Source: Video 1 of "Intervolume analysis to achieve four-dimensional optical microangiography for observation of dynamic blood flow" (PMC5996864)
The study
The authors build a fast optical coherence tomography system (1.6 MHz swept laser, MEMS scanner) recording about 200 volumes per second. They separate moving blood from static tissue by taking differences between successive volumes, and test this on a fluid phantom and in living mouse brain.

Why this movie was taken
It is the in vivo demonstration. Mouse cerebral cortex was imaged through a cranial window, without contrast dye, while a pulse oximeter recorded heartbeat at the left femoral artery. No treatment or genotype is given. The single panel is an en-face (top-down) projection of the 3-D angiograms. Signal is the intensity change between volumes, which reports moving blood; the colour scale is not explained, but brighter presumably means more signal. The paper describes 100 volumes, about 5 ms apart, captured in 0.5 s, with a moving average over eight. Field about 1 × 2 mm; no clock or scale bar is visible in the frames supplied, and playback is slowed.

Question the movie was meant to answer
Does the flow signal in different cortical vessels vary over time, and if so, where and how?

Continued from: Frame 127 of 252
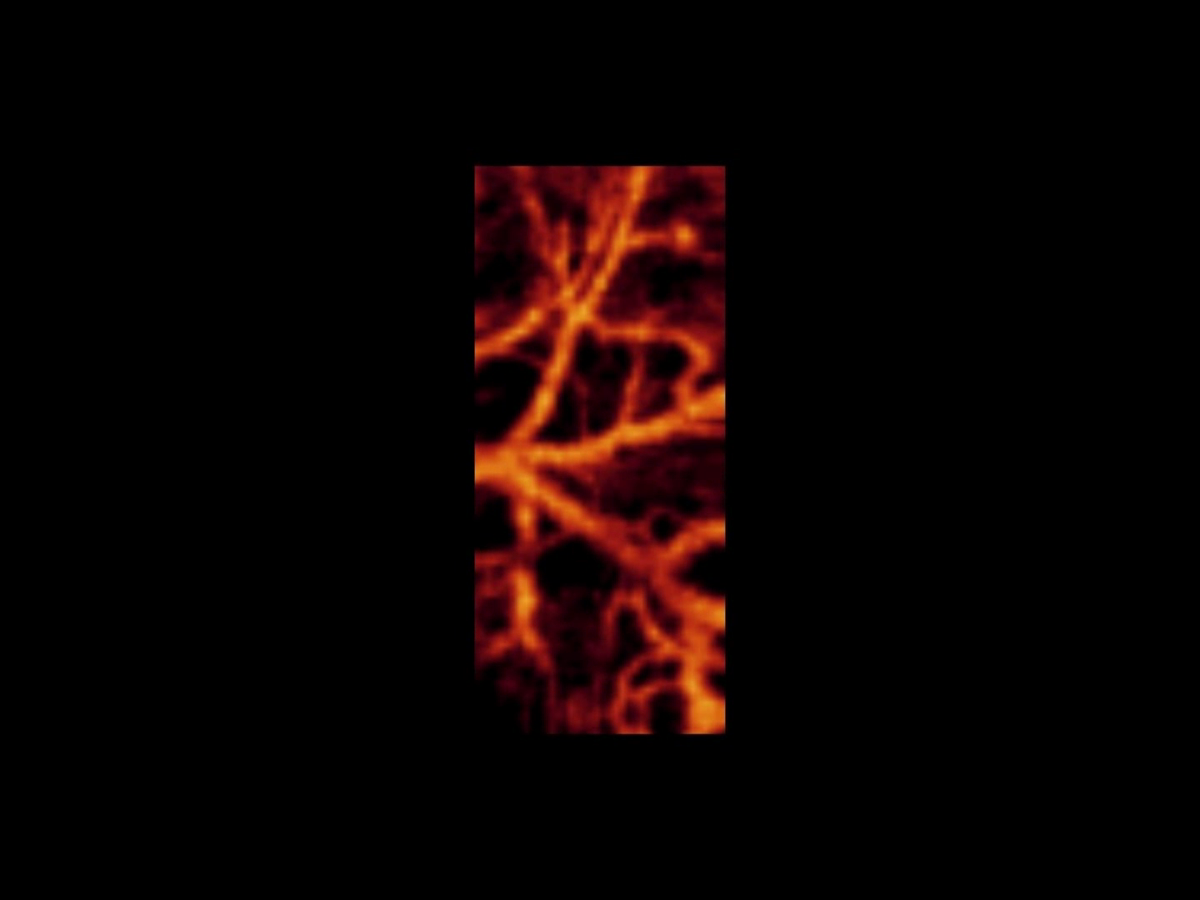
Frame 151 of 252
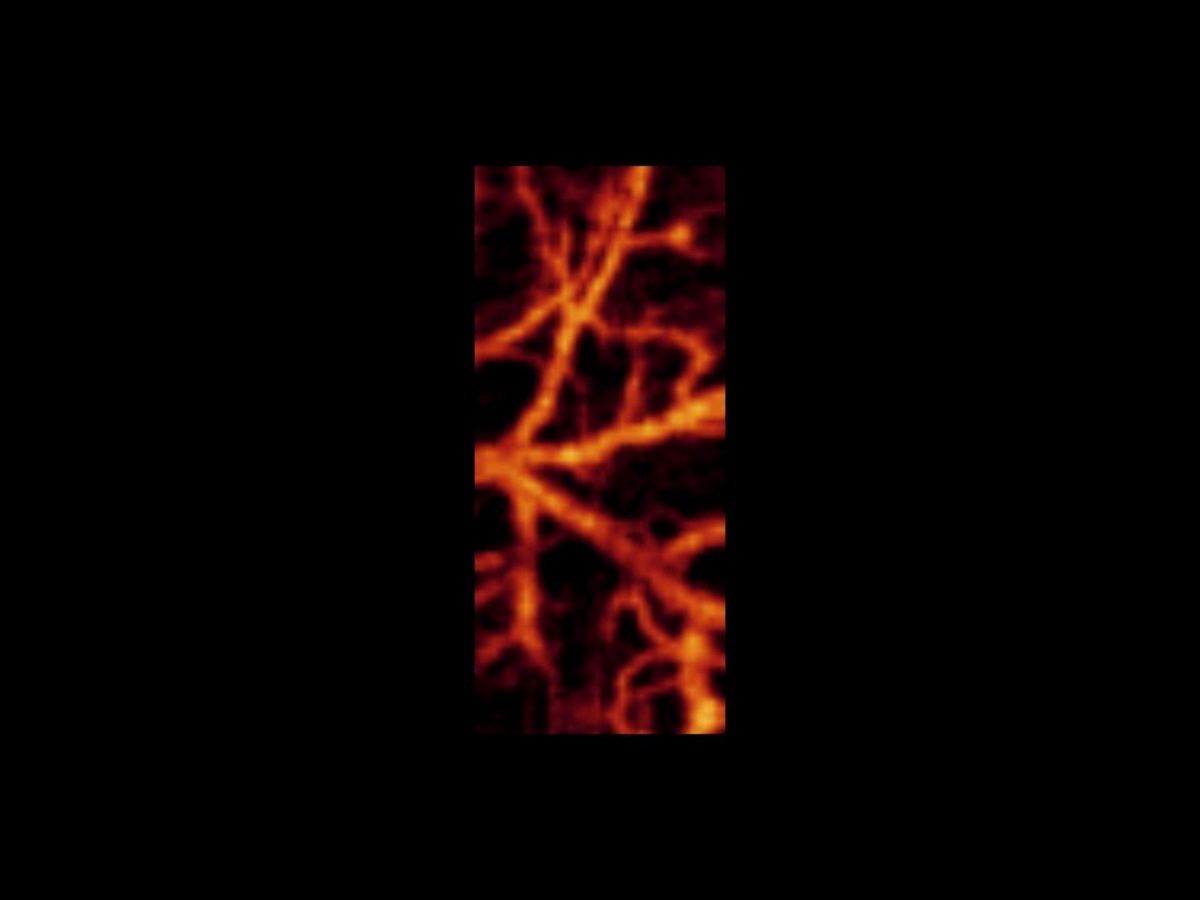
The lower trunk and the large trunk near the arched branches gain red-cell signal late, while the tissue between vessels stays quiet or darkens. Brain motion should raise vessels and haze together, so these gains more probably come from the blood itself: more red cells, or a change in their speed or orientation. They appear at nearly the same time in separated stretches, including where the hooked branch meets the lower trunk, making this a better candidate for a pulse effect than earlier changes. It is not a network-wide surge, however: the hooked branch's upper limb weakens progressively, and the descending vessel's short segment gradually loses its regained strength. Without the heartbeat trace, local cell passage and speckle remain possible.

The straighter branch stays clear near the lower trunk but fades toward the hooked branch; its upper connection probably still carries blood below detection. If timing is even, this takes about 48 ms, slightly longer than the averaging window.

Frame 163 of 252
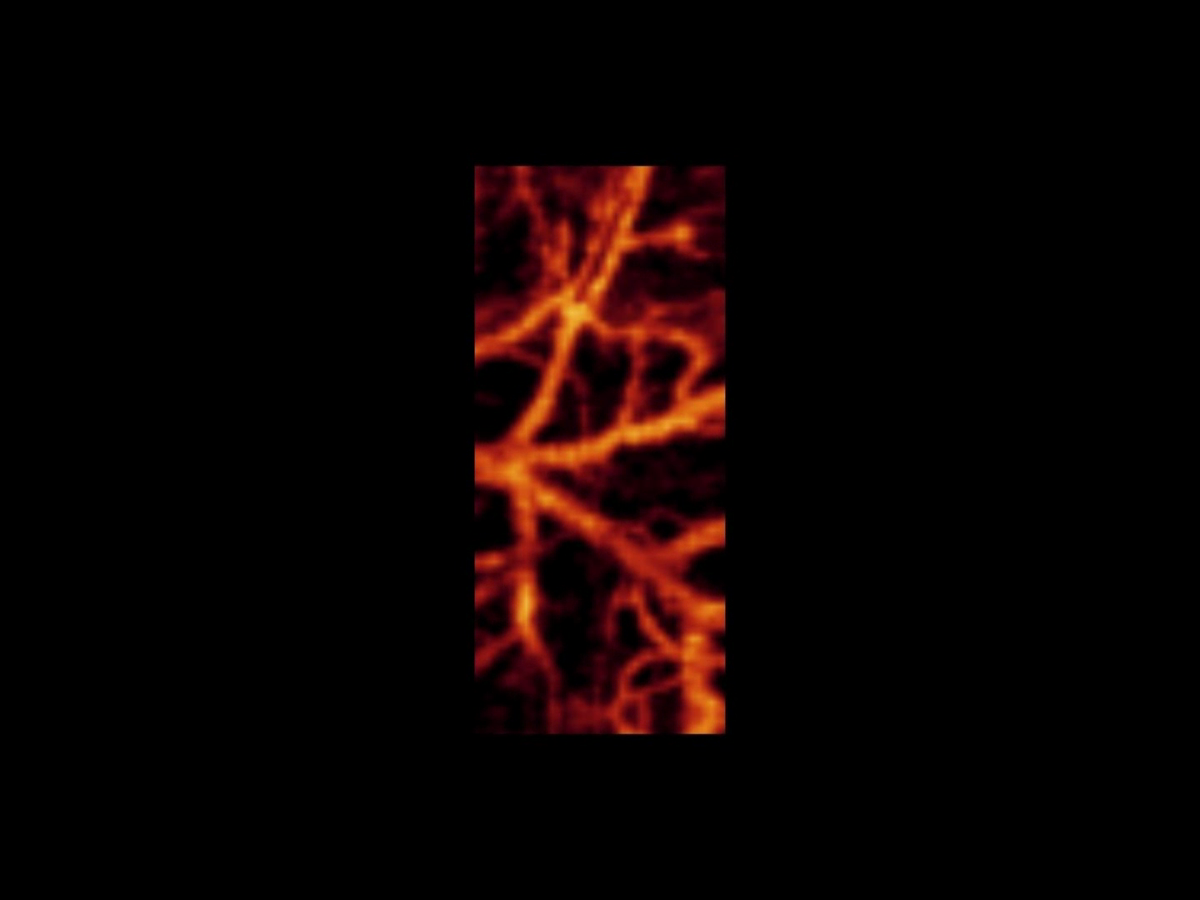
The straighter branch regains detectable red-cell signal along its upper half and again forms a continuous path between the hooked branch and the lower trunk. This supports the earlier view that blood still passed there below detection. The tissue on either side stays dark, so motion alone is unlikely to explain the recovery, which comes mostly late.

The gains in the lower trunk and the large trunk near the arched branches largely fade, so they were brief. Their joint decline still allows a pulse effect. The descending vessel's short segment strengthens while haze at its level falls, so that gain is more likely to be within the blood. The bundle's convergence also brightens, but mostly as haze at the same level nearly doubles, so much of its gain is doubtful. Different vessels could vary with different phase or strength, though local red-cell passage and speckle explain this equally well.

Late haze appears beyond the hooked branch and at the same level across the bundle, in a band more suggestive of slight movement of the brain or scan than capillary filling. If timing is even, only about 24 ms has passed, less than the averaging window.

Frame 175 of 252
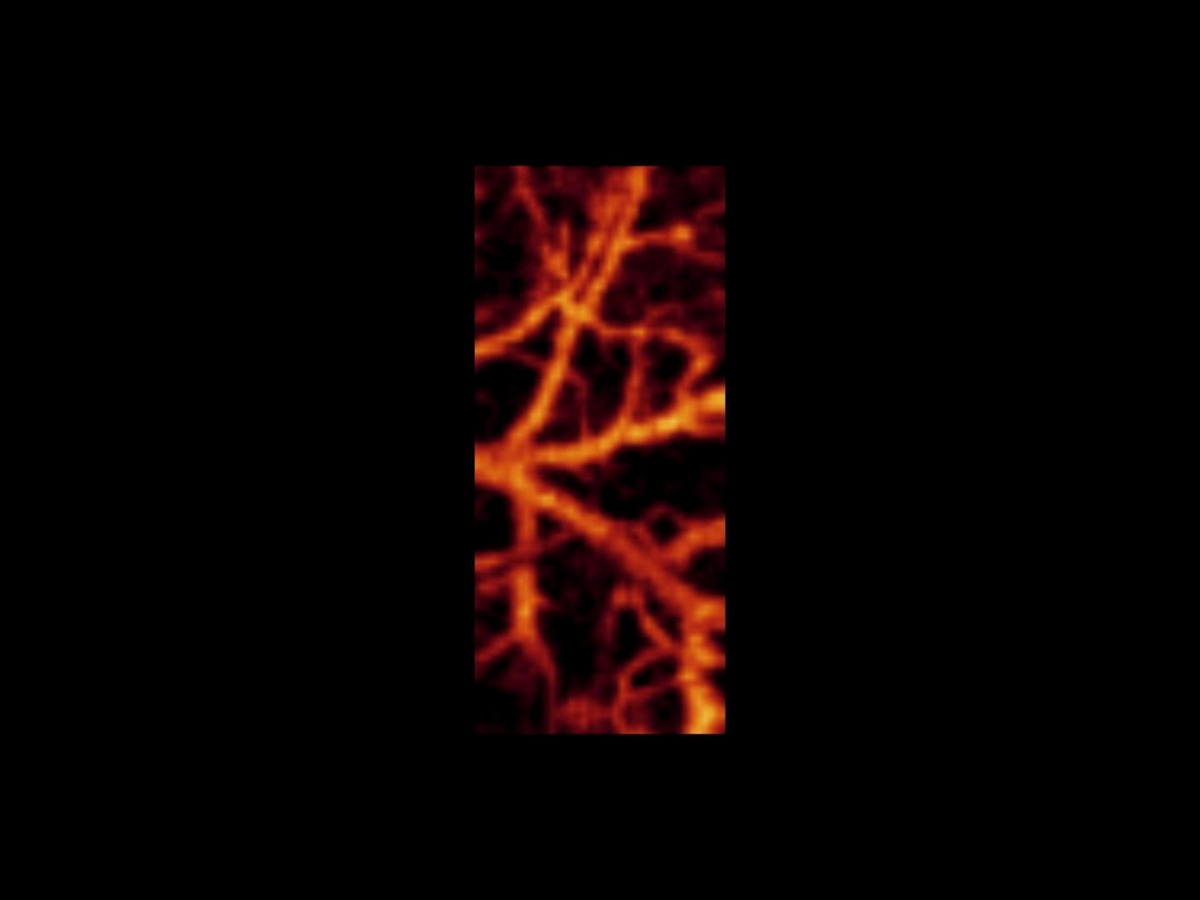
The large trunk near the arched branches gains red-cell signal again, late, with no net rise in haze at its level, so motion alone would not readily explain it. The lower trunk beyond the hooked branch dips, then recovers to slightly above its starting strength; the tissue below it darkens, but haze at the trunk's own level rises, so this gain is less secure. If timing is even, both come about 50 ms after the previous joint gain, sooner than a typical mouse heartbeat would repeat, which weakens a simple once-per-beat pulse. Local changes in red-cell number, orientation or speed, with speckle, are now more likely.

Other vessels move the opposite way: the bundle's convergence eases gradually, and the descending vessel's short segment stays strong before dimming late. The band of haze at the level of the bundle and beyond the hooked branch clears mostly at the end, fitting a brief movement leaving the average, although faint mottling appears nearer the bright-tipped branch. The straighter branch remains continuous, and the thin link to the lower trunk becomes traceable again, so its earlier fading was probably a loss of detection rather than vessel closure.

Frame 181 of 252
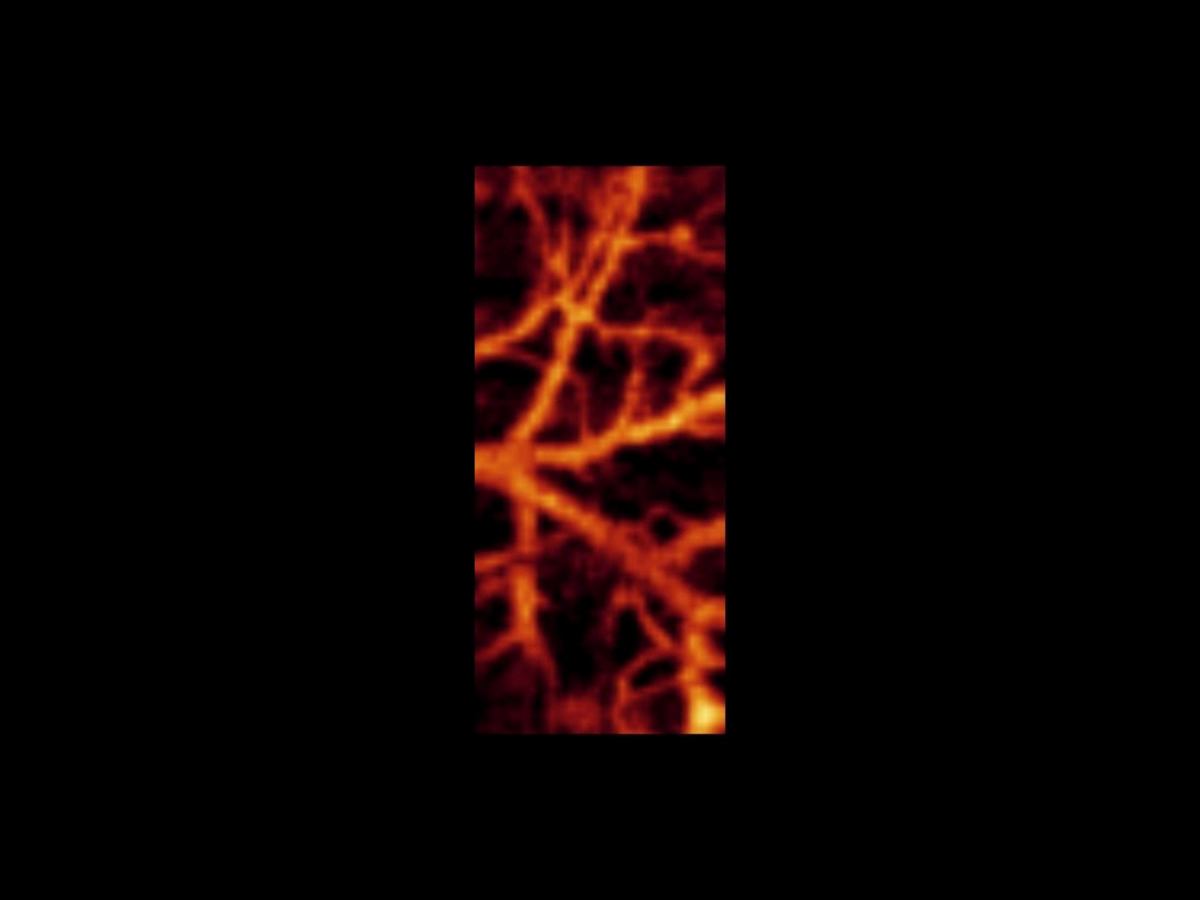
The large trunk beside the arched branches brightens by about a fifth at its far end, while its middle stretch does not change and the descending vessel's short segment eases slightly. Haze at the level of that far end rises by more than a third right across the cortex, including on the side opposite the trunk. Movement is therefore part of the burst; its confinement to one short stretch suggests local red-cell passage or speckle as well.

This is one of the largest single steps in haze so far, about 30% over the whole field, against about 3% for the large vessels. Haze rises around the bundle and between the diagonal trunk and the descending vessel. Near the bundle it is broken by a dark strip running across separate vascular territories, and tissue between the bright-tipped and hooked branches darkens. This banding again fits movement during scanning better than capillary filling.

The straighter branch becomes patchier toward the hooked branch without losing signal overall, and strengthens near the lower trunk. If timing is even, only about 12 ms has passed, two or three volumes within an eight-volume average, so a brief disturbance could cause all of this.

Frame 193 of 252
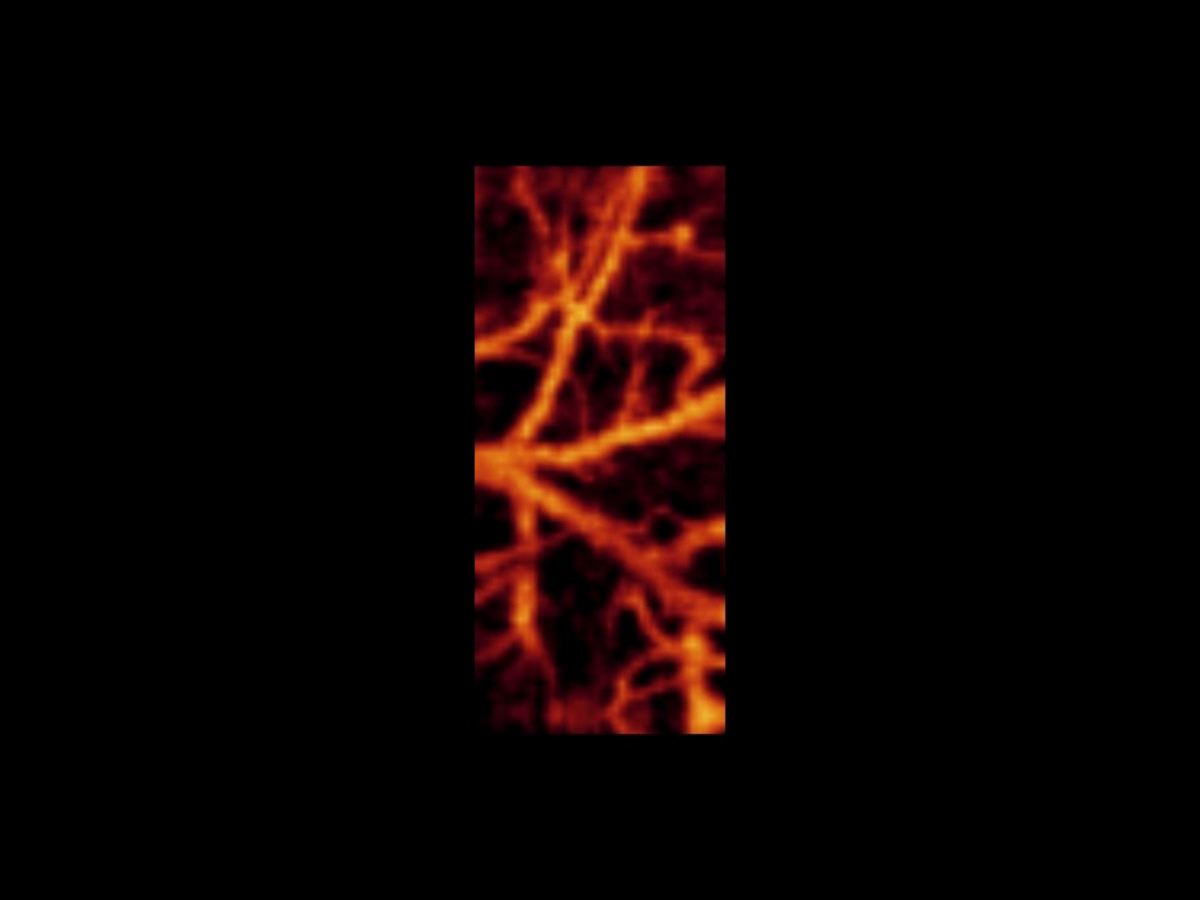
The large trunk beside the arched branches loses most of its burst of red-cell signal at the far end over two angiograms, returning close to its strength before the burst. Haze at that end of the field rises further at first and falls only in the second step, so the early loss is not simply movement dying away; local red-cell passage or speckle probably contributed to the burst. The capillary territory between the descending vessel and the diagonal trunk also darkens, mainly late, sharpening the trunk's edge without evidence of constriction.

Movement has not simply stopped, because faint haze rises below the lower trunk by mid-interval and partly persists. Within vessels, the far part of the diagonal trunk weakens late, while the point where the arches meet their trunk brightens by nearly a fifth with little change in haze at its level. Such opposite neighbouring changes favour local red-cell passage or speckle over a shared pulse surge. A short stub beyond the hooked branch also becomes clearer, probably a small vessel rising above detection.

If timing is even, only about 24 ms has passed, less than the averaging window, so no cardiac phase can be assigned.

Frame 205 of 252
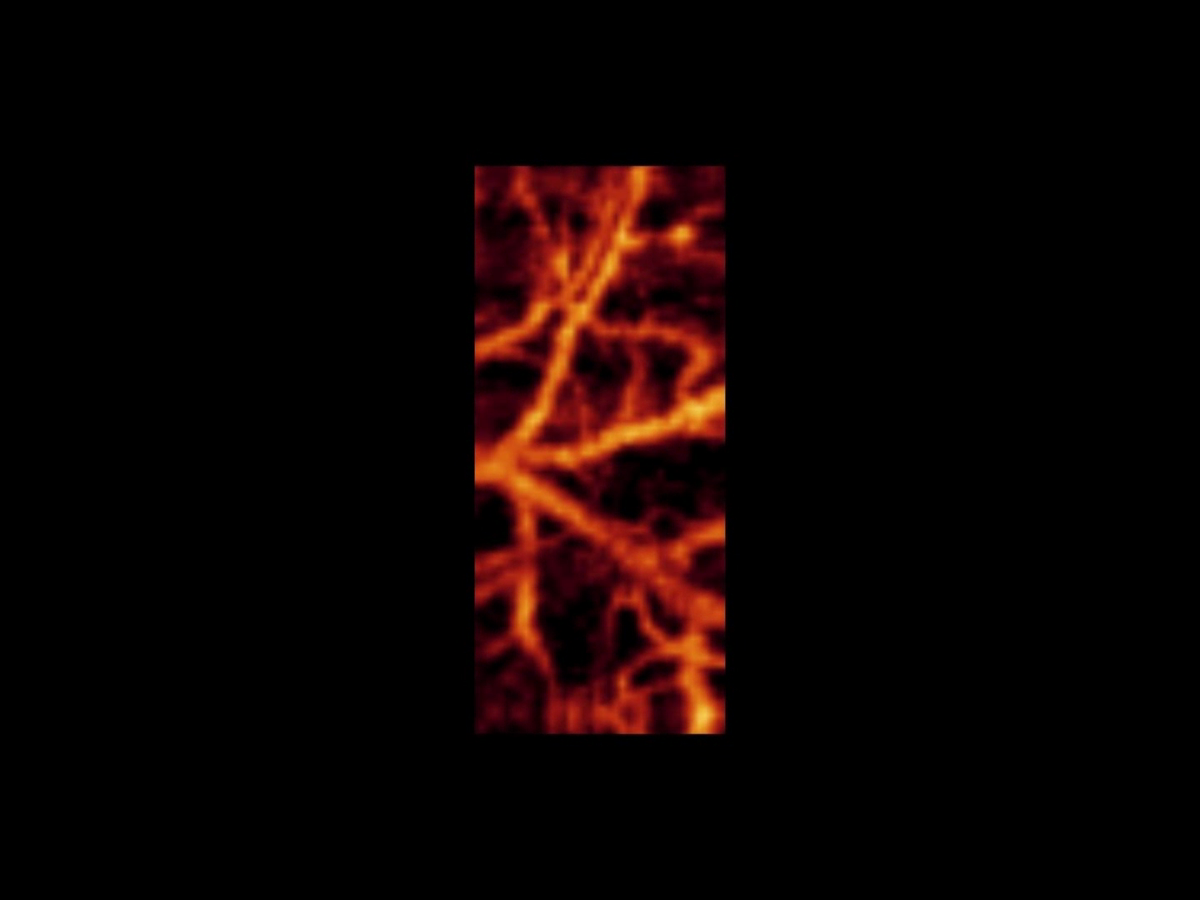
The lower trunk and a side vessel's junction with the diagonal trunk gain signal, but haze at each one's own level rises much more steeply, so movement could account for a good part of both gains. The tissue between them does darken, which shows that the disturbance is banded, not that it is absent. The lower trunk gains about an eighth and is brightest near the hooked branch; more red cells, or a change in their speed or direction where streams merge, may contribute. The upper trunk brightens too, at the fork with the bright-tipped branch and along the limb beside the bundle, with haze also rising beside the limb. The large trunk beside the arched branches does not share the rise: its far end dips and recovers, and its meeting point with the arches brightens and fades back. This uncoupling weakens the case for a shared pulse further.

Most of the earlier haze below the lower trunk clears, fitting a brief movement leaving the average, yet haze rises between the diagonal trunk and the descending vessel, and around the thin link to the lower trunk, blurring it. The stub beyond the hooked branch fades, so its identification as a small vessel is less secure. If timing is even, this spans about 24 ms, still less than the averaging window.

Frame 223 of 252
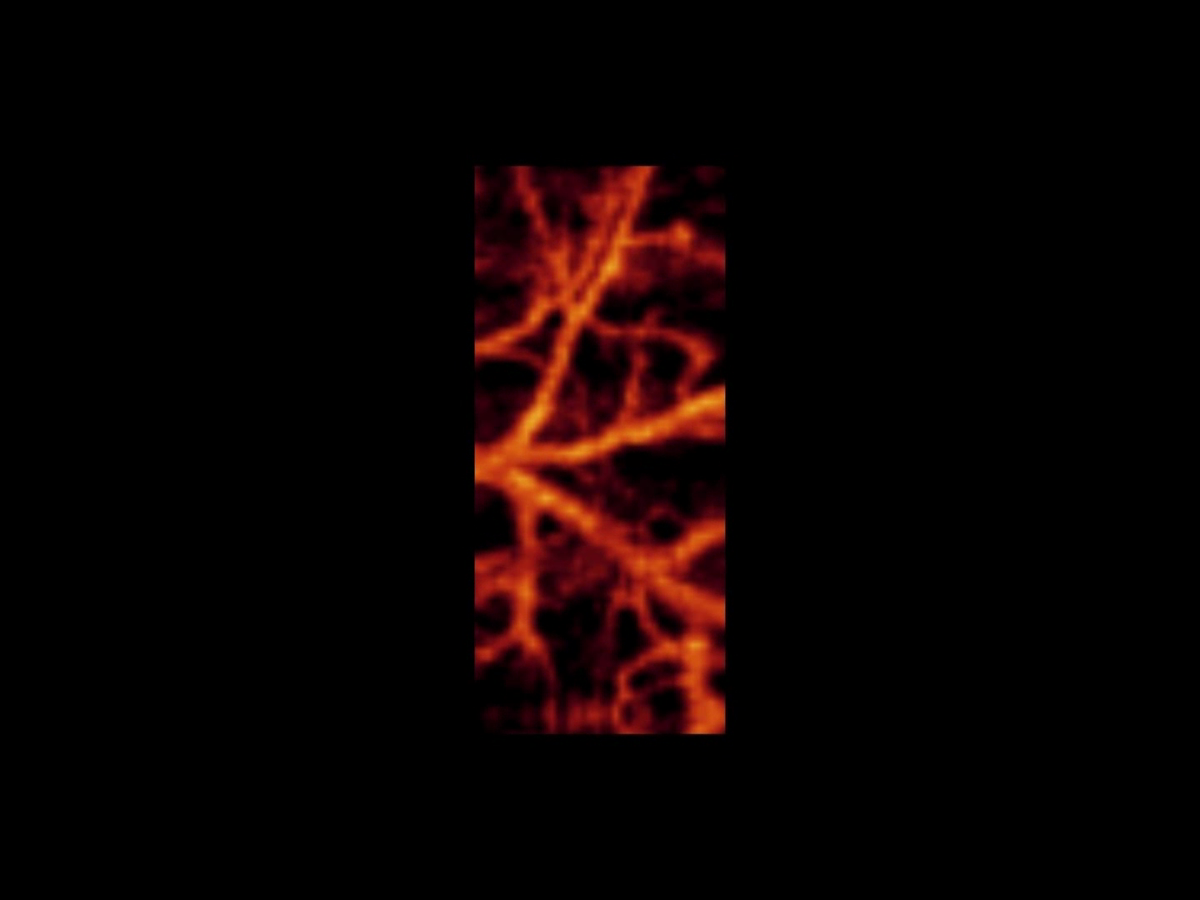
A compact burst of signal appears on the upper trunk between the bundle's convergence and the bright-tipped branch, stays intense for two angiograms, and is mostly gone at the end. It is among the strongest focal signals so far. Its confinement to one short stretch suggests a brief local change in red-cell number, orientation or speed, or a speckle event, held in view by the eight-volume average.

In the last step the whole network then dims by about a tenth, in vessels of every size. Only two or three new volumes enter the average here, so real flow signal would have had to fall by about 30% in them everywhere at once; a change in overall signal or display scaling is more likely than a fall in blood flow. Comparisons between vessels across this step are more reliable than absolute losses. The large trunk beside the arched branches loses its far-end strength earlier and progressively, so that decline is separate. The diagonal trunk holds its brightness near its origin.

At the far end of the descending vessel, the side limb strengthens into a continuous path to the field edge even as everything else dims, while its partner thins. If this is a diverging fork, red cells may divide unequally between daughter vessels, as known in capillary networks (PMC6750893), but flow direction is unknown and speckle could do the same. Haze rises beneath the diagonal trunk despite the dimming and falls toward the field's far end, again suggesting banded motion. If timing is even, about 36 ms passes.

